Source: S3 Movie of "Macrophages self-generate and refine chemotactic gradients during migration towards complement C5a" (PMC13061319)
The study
The authors film mouse bone marrow-derived macrophages (BMDMs) and cultured human THP-1 macrophage-like cells in Insall chemotaxis chambers, where two wells are joined by a bridge, and test how the cells move in different arrangements and concentrations of the complement attractant C5a.

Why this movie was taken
It compares two starting doses of C5a, each initially the same in both wells and on the bridge. Left panel: 10 nM C5a; right panel: 100 nM C5a (labelled "everywhere"). In each panel the top well was loaded with BMDMs plus C5a, the bridge is the wide band in the middle, and the bottom well was loaded with C5a only. According to the methods, cells were treated with LPS the day before chemotaxis experiments. Phase contrast, 10x objective, 37 °C, no fluorescent marker. The caption gives one frame per 10 min; the printed clock runs from 00:00 to 23:50 h, but the file has 97 frames, so rely on the clock. Scale bar 200 µm.

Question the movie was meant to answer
Does the starting C5a concentration affect whether, when and how the macrophages move onto and along the bridge, and how they are oriented?

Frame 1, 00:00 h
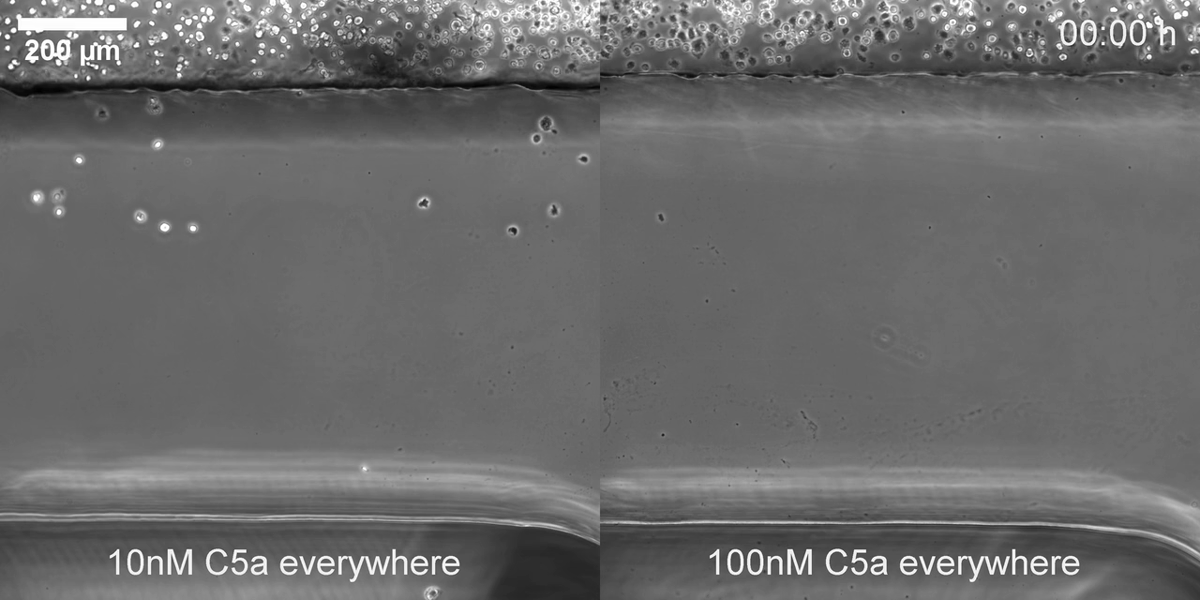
Bone marrow-derived macrophages, primed with LPS the day before, sit crowded in the upper well beside a bridge that leads to a cell-free reservoir of the same C5a. Macrophages sense C5a through C5aR1, a Gi-coupled receptor. In general, a difference in receptor occupancy across the cell biases Rac- and Arp2/3-driven actin protrusion toward the side with more ligand. Here C5a starts equal everywhere, so no imposed gradient tells a cell which way to go.

Direction could still arise if the cells make it themselves. Ligand-bound receptors are internalised, and a dense population that removes C5a locally would leave more of it ahead on the bridge, a self-generated gradient. In Dictyostelium doing this with folate, saturating attractant delays the migrating wave rather than blocking it (PMC4794234). Dose should then matter: 10 nM could be depleted quickly, whereas 100 nM could keep receptors near saturation for longer. This is a prediction, not yet a result.

At 00:00 the population is unpolarised: most macrophages in the well are round and phase-bright or compact, with no stream crossing the edge. About 16 compact cells already lie on the 10 nM bridge, against at most one small object at 100 nM. They were probably carried there during loading, so this head start should not be read as chemotaxis.

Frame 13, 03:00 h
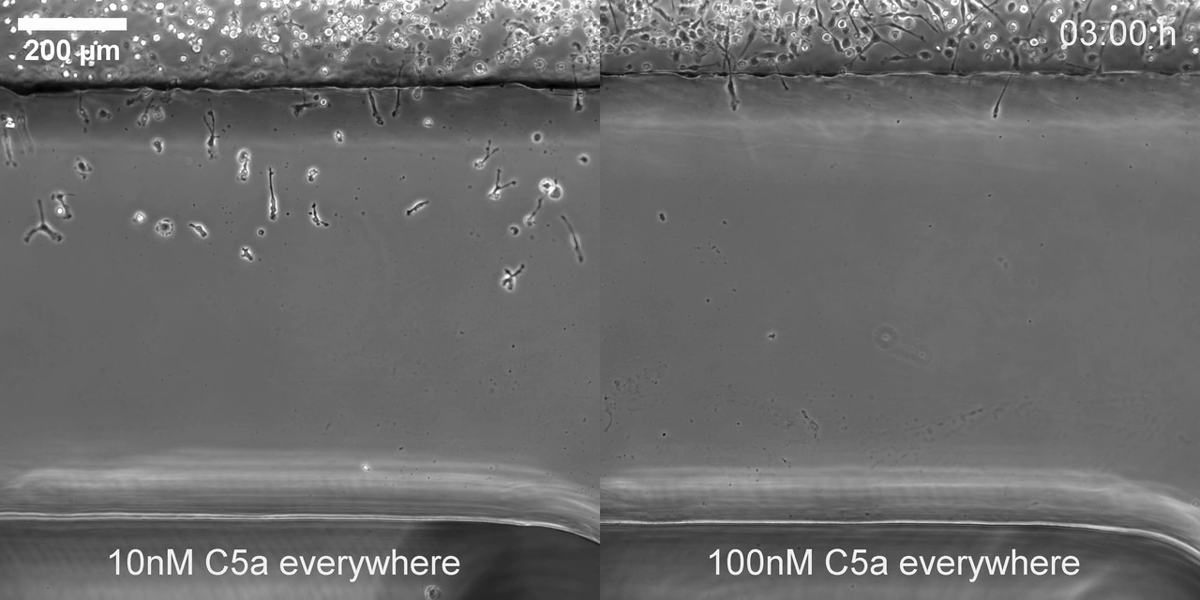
At 10 nM, macrophages have polarised and are leaving the crowd. The first push across the well edge by about 01:00, and by 03:00 newcomers have gone up to about 360 µm onto the bridge. The fastest are still compact: several cover 120 to 130 µm in 20 min, around 6 µm/min, then elongate and slow, whereas long cells travel at roughly 1 to 4 µm/min. Rounded cells have little rear to release, although loosely attached ones could partly be carried. Many cells point away from the well with a thin tail trailing behind, as expected if actin protrusion is concentrated at the front and the rear retracts more slowly. Several loaded cells barely move and others fork, so simply sitting in C5a does not give every cell a direction.

At 100 nM, only two long cells reach onto the bridge, the first around 02:30. Yet many in that well have spread and elongated, arguing against a general failure to adhere or polarise. The lag fits slower depletion of a saturating dose, the self-generated gradient predicted earlier. C5a itself is unseen, though, and outward dispersal from a crowd or unequal cell loading could contribute.

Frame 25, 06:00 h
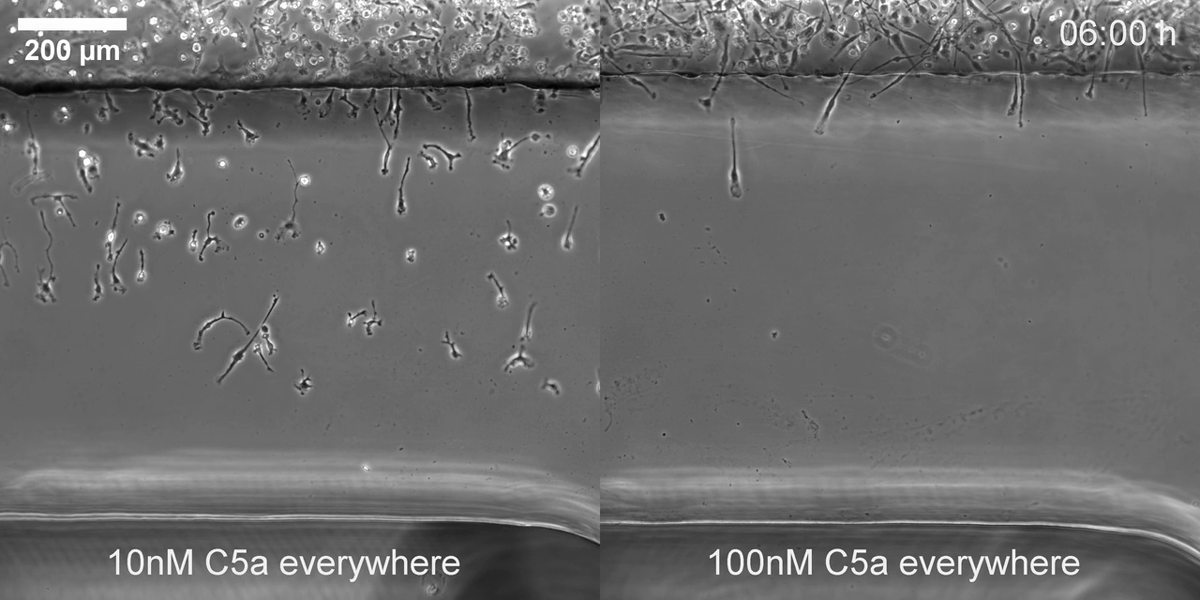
At 10 nM the macrophages keep travelling away from the well, and new arrivals fill in behind them. The foremost cells go from roughly 350 to 550 µm beyond the edge; one covers over 2 µm/min until 04:00, then slows. Most movers carry broad, often forked protrusions ahead and a long tail toward the well, suggesting branched-actin fronts competing while actomyosin retracts the rear. Direction is imperfect: some cells bend or arch sideways, and several round ones stay put.

At 100 nM one pioneer crawls on to about 220 µm, while its early companion stops near 100 µm, reverses after 03:30 and has drawn its body back into the well by 04:00, leaving only a thin process on the bridge. Crossing the edge is thus not yet a commitment to leave. From about 04:50 more elongated cells cross the edge, pointing outward. This later start fits a larger C5a dose taking longer to deplete. Sustained outward polarity favours a directional cue over random dispersal, but crowd repulsion and unequal loading remain possible.

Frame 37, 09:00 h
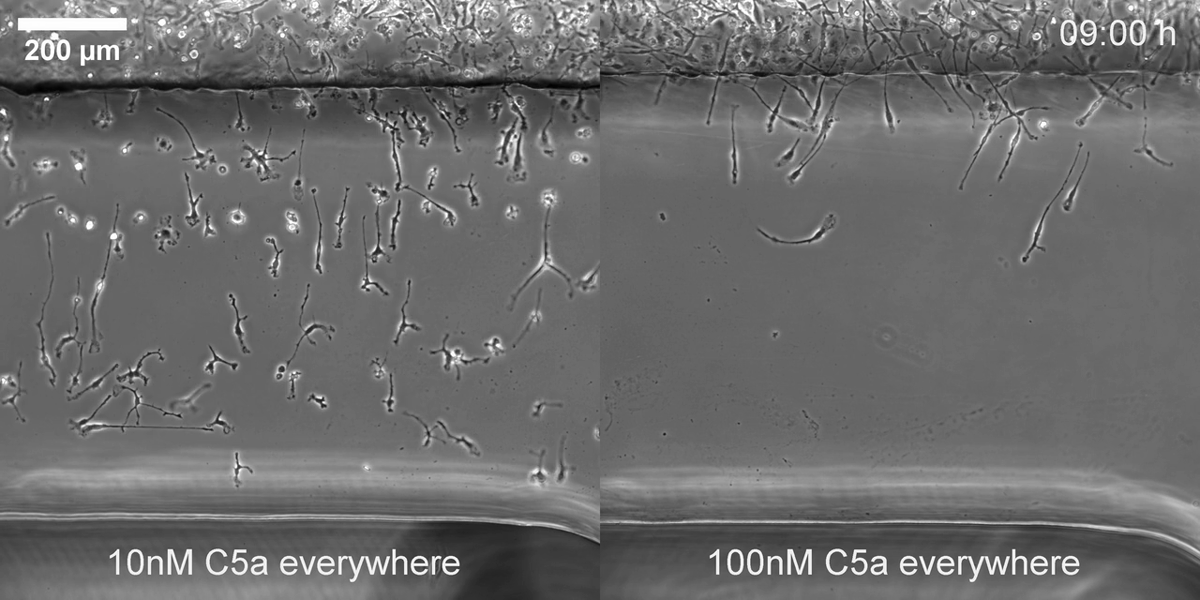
At 10 nM, the macrophages now occupy nearly the whole bridge: the first reach the far rim, about 750 µm from their well, around 08:00, and new arrivals keep joining behind. Many remain aligned outward with trailing tails. Near the far side, however, several point sideways, and by 09:00 one spans nearly 300 µm across the bridge, perhaps because competing fronts receive a weaker directional cue there.

At 100 nM, more elongated cells leave the crowd, well over a dozen by 09:00. One advances from about 170 to 340 µm between 07:30 and 09:00, nearly 2 µm/min, within the range of the long 10 nM cells. The higher dose therefore seems to delay departure rather than prevent crawling. The early pioneer, already bent by 06:40, veers sideways after 07:00, then curls back while later cells overtake it. It may have outrun the steep part of a crowd-made C5a gradient, though one cell's turn could be chance.

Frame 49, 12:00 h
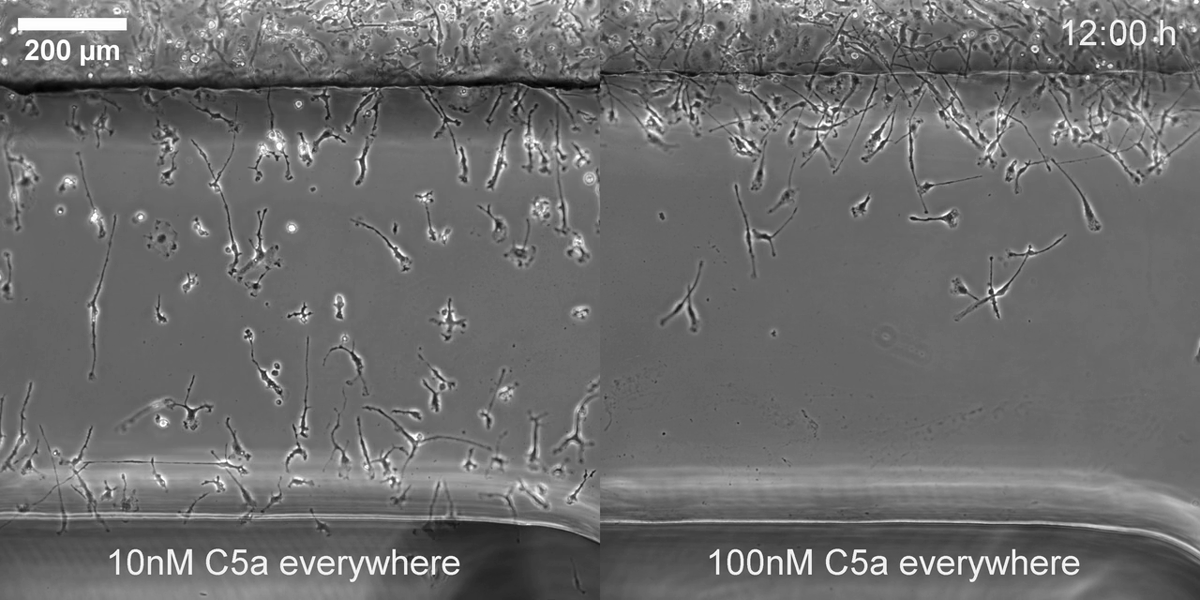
At 10 nM, the macrophages are piling up along the far rim, and a few cross into the far well, the first around 10:20, while the middle of the bridge thins. Many there again point outward with trailing tails, which weakens my earlier idea that the cue fades near the far side. A cell-free reservoir still rich in C5a could sustain a gradient there; the rim may also slow cells physically. One large forked cell shows how direction is settled: its two fronts spread into an arch, its tail retracts by 10:00, then one front leads while the losing arm becomes the new tail. That suggests fronts competing for polarity machinery.

At 100 nM, a dense band of macrophages now leaves the well, and leaders reach about 450–470 µm, with one at the edge of the field already near 530 µm. One covers about 125 µm after 11:00, but the former leader slows to around 0.5 µm/min and meets neighbours, and the early pioneer stays sideways. Recruitment has strengthened, consistent with delayed depletion, but leaders still steer imperfectly.

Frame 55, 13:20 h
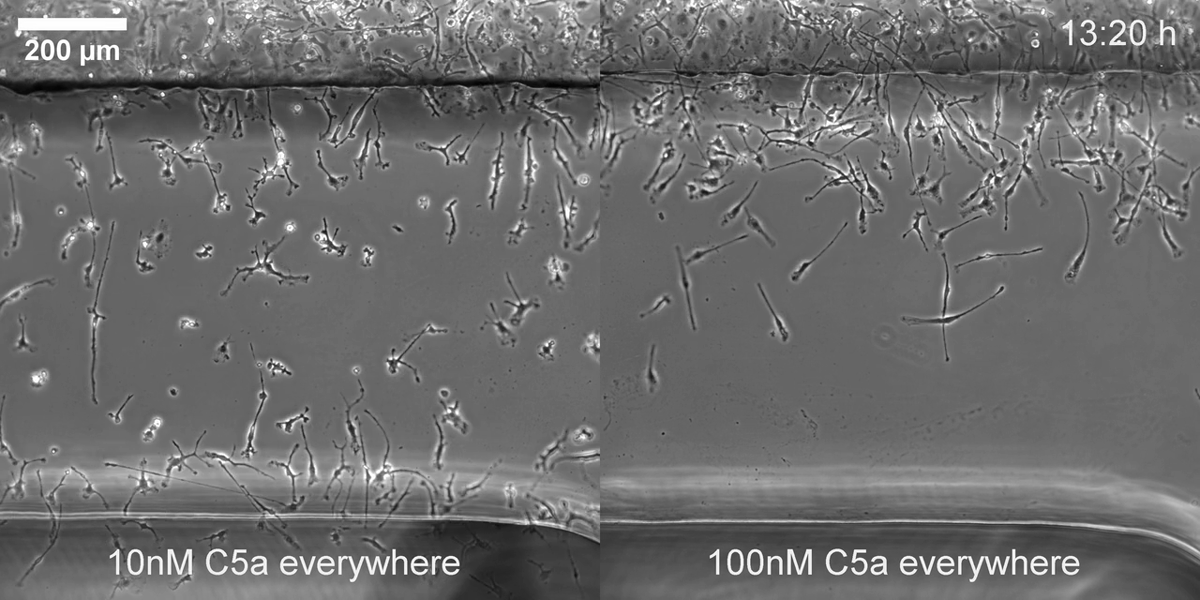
At 100 nM, departure has become a massed advance: the dense front of macrophages moves from about 200 to 300 µm beyond the well edge, with newcomers filling in behind. A moving, crowded front fits cells depleting C5a where they are and following the higher concentration just ahead, although crowd pressure could also contribute. Ahead of it, leaders differ. One cell crawls outward at nearly 2 µm/min, and another reaches roughly 580 µm. The cell that had been crossing that second leader slides about 50 µm back toward the well, while others lie sideways, so the cue still seems weak or noisy for isolated cells.

At 10 nM, macrophages still find direction in mid-bridge. One four-armed cell stays put, then drops its cross-like form after 12:20 and travels about 150 µm toward the far side, probably as one actin front outcompetes the others. More cells enter the far well, consistent with C5a remaining there.

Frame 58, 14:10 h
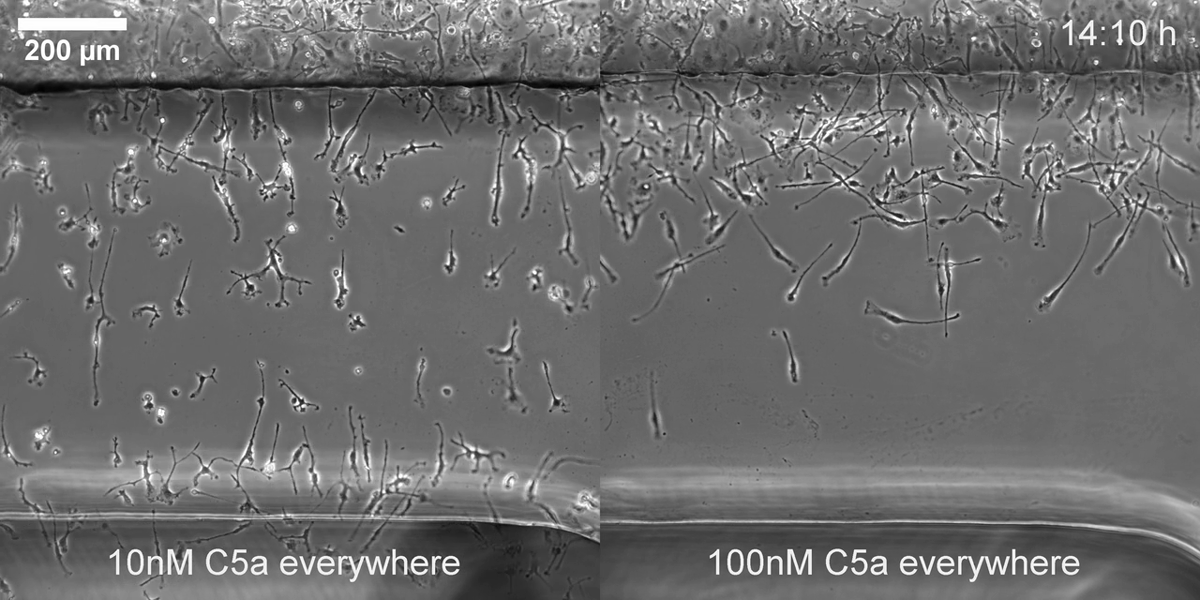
At 100 nM, the two outward-pointing leaders keep crawling while the crowd behind slows but does not stop. The foremost macrophage reaches about 670 µm from its well edge at nearly 2 µm/min, and the second gains about 80 µm. The dense front gains roughly 40 to 70 µm, about 1 µm/min, although many of its central cells lie sideways. Crowd pressure alone would not readily explain fast, steady travel by isolated leaders; a directional cue still seems likely. It is not followed by all: the retreating cell carries its body roughly another 90 µm toward the well, and its sideways neighbour gains little ground. Cells ahead of a depletion front would meet near-saturating C5a, where direction is hard to read, which could explain such reversals.

At 10 nM, a compact cell polarises and travels about 100 µm outward, trailing a tail, while a forked cell consolidates into one front and gains about 65 µm. The large branched cell keeps several arms and stays put, and a very long cell also makes little progress. Probably no protrusion has won the competition for polarity there, or firm adhesions hold the ends in place.

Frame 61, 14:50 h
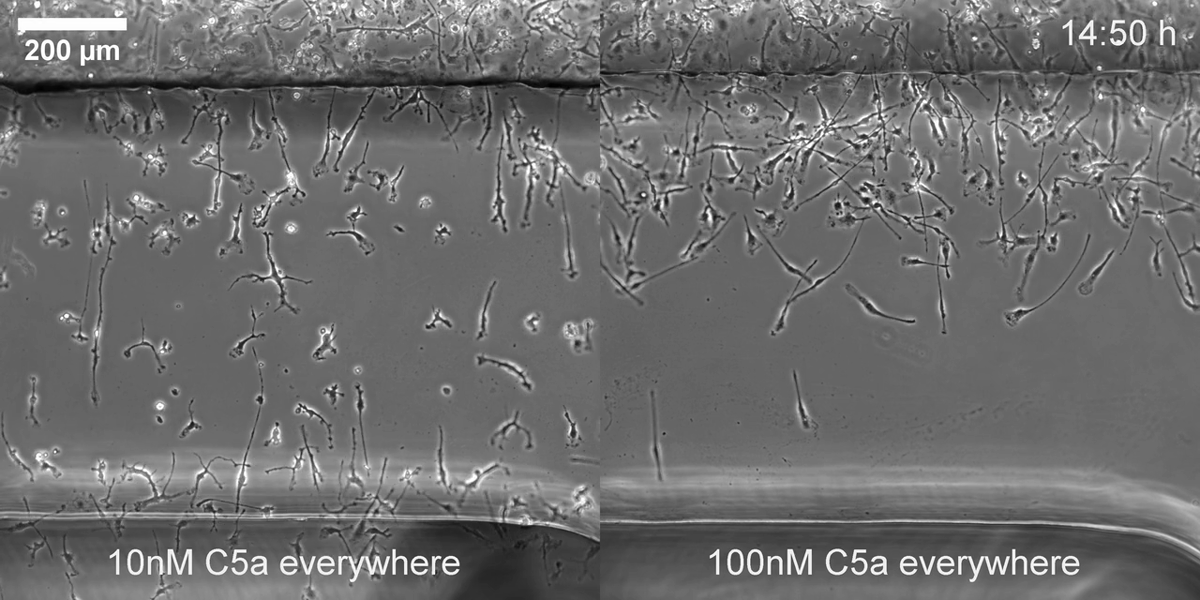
At 100 nM, the two leaders keep crawling outward at about 2 µm/min, and the foremost reaches roughly 750 µm from its well. The crowd follows unevenly: its flanks push out by about 75 µm with several cells pointing outward, while its centre gains little and stays largely sideways. The sideways macrophage separates from its neighbour and swings its broad front about 40 µm back toward the well, so outward guidance remains unreliable between leaders and crowd.

At 10 nM, front advance and rear release come apart. One macrophage extends about 70 µm outward while its tail end stays put, stretching to nearly 300 µm, probably because rear adhesions resist actomyosin pulling. Another loses part of its tail: a strand is left behind by 14:30, shrinks to a dot by 14:40, and the cell becomes compact. The very long cell still stalls.

A smaller macrophage emerges beside the large branched cell, travels outward, then forks, so some of the complexity I assigned to that one cell probably came from overlap. The branched cell itself shifts about 30 µm, then stops with its cross of arms intact, its polarity apparently unresolved.

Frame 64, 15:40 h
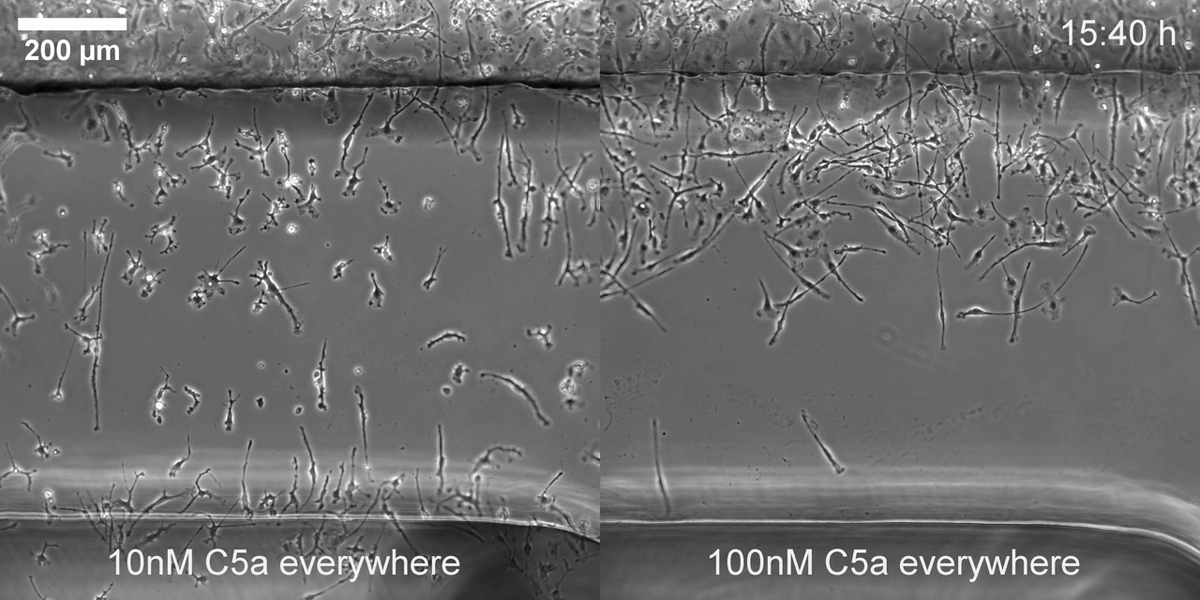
At 10 nM, delayed steps of the motility cycle now complete. The stretched macrophage releases its rear: its tail end moves about 175 µm toward the far rim, over half of that by 15:10, while its front hardly advances. This abrupt shortening suggests that adhesions yielded to actomyosin tension; macrophages lacking RhoA and RhoB are known to retract their tails poorly (PMC4848558). The large branched cell, unresolved at 14:50, loses one side arm, thins the other, and pushes a thick front about 40 µm outward as its rear shortens, as expected if one front wins. The very long cell has not permanently stalled; it extends about 45 µm while its tail end holds.

At 100 nM, the foremost macrophage nears the far well, about 810 µm out, but slows to roughly 1.2 µm/min; its companion slants sideways while travelling outward at about 1.6 µm/min. The crowd advances by about 35 µm overall, as its lagging centre catches up with the flanks, roughly 0.7 µm/min and under half the leaders' pace. Many members lie sideways. A crowd-made C5a gradient could still draw the front on, but crowding or shallow depletion may keep it from aligning each cell.

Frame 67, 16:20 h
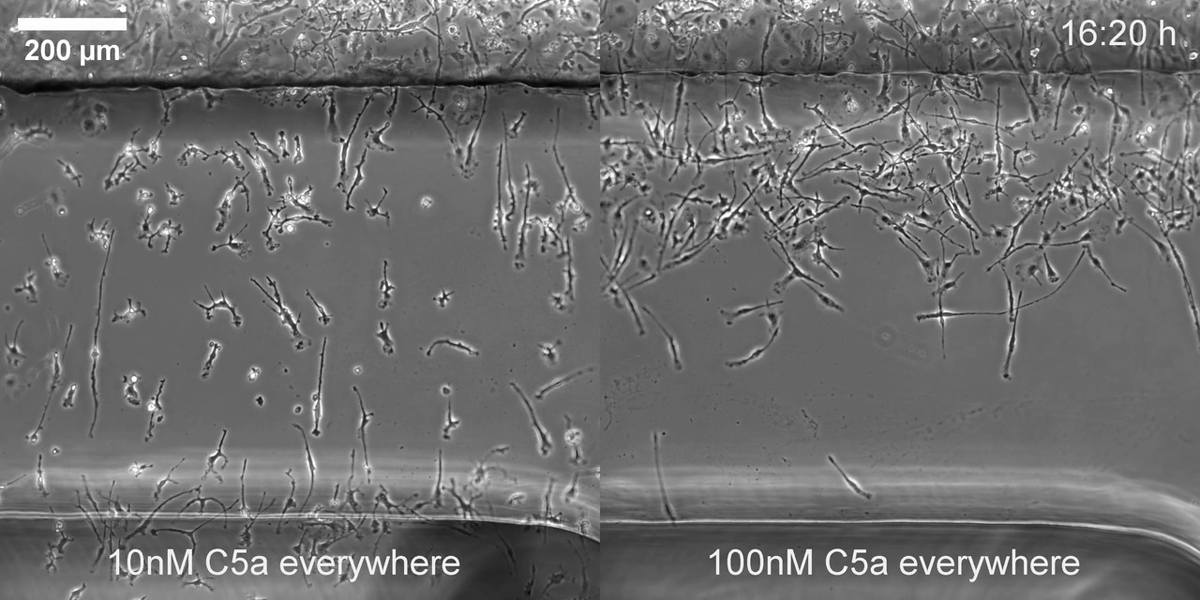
At 10 nM, the small macrophages now cover the most ground. One compact cell travels about 200 µm outward, close to 5 µm/min, much like the compact newcomers of the first hours, and two small neighbours also gain about 100 µm. Short cells probably have fewer rear adhesions to break, so each advance becomes displacement. A forked cell peels off the very long macrophage and goes about 75 µm outward after 15:50, so the apparent branch there was a second cell. The long one gains only about 10 µm with its tail end fixed. The large branched cell advances roughly 25 µm behind one broad front, but two tails still anchor it, so its rear has not resolved.

At 100 nM, the foremost macrophage stalls at the far rim while its rear shortens. Its companion keeps slanting outward at about 1.7 µm/min, leaving a faint strand behind. Two cells push about 70 µm beyond the crowd, yet another turns sideways: outward guidance has returned only partly.

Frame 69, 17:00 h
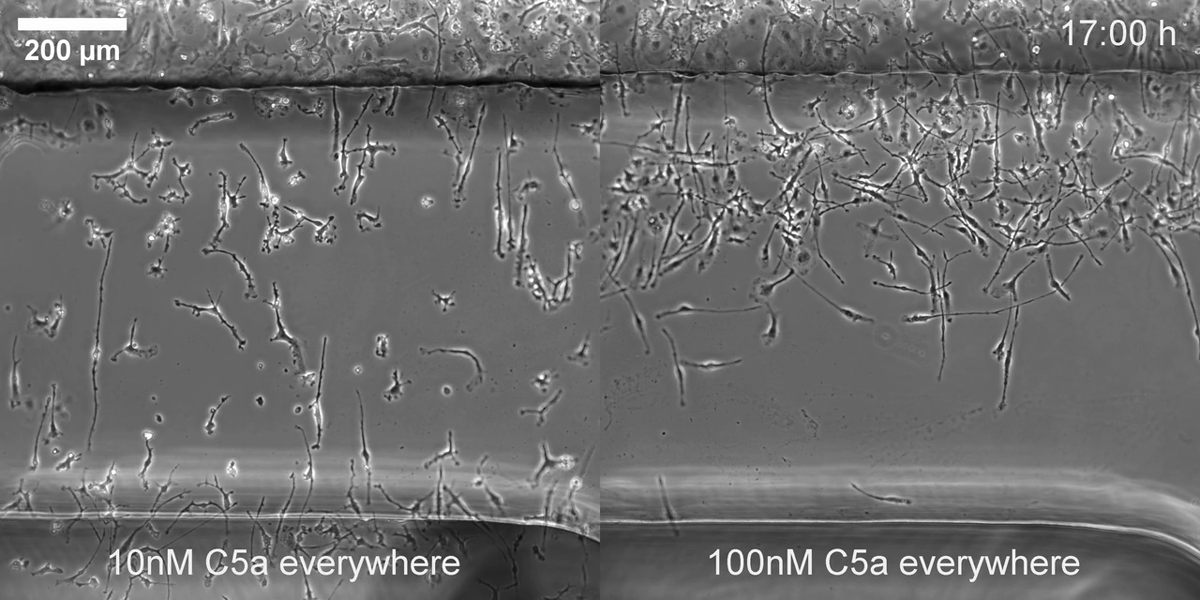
At 10 nM, several macrophages settle their polarity. The large branched cell now has one clear rear in place of its two tails and carries its broad front about 55 µm outward. A cell arched across the bridge turns one end outward by about 65 µm while its other end holds, as expected if one actin front wins. Near the far rim, a long cell releases its rear after 16:40, and its tail end springs forward about 75 µm. The very long cell gains about 30 µm with its tail end still fixed.

At 100 nM, the foremost macrophage just crosses the rim as its rear shortens by about 85 µm, whereas its companion turns and slides along the rim, perhaps because outward guidance is weak there or the rim deflects it. A second set of leaders reaches about 610 µm, gaining 55–70 µm, but a neighbour crawls sideways and the crowd lags. Outward guidance thus remains cell by cell.

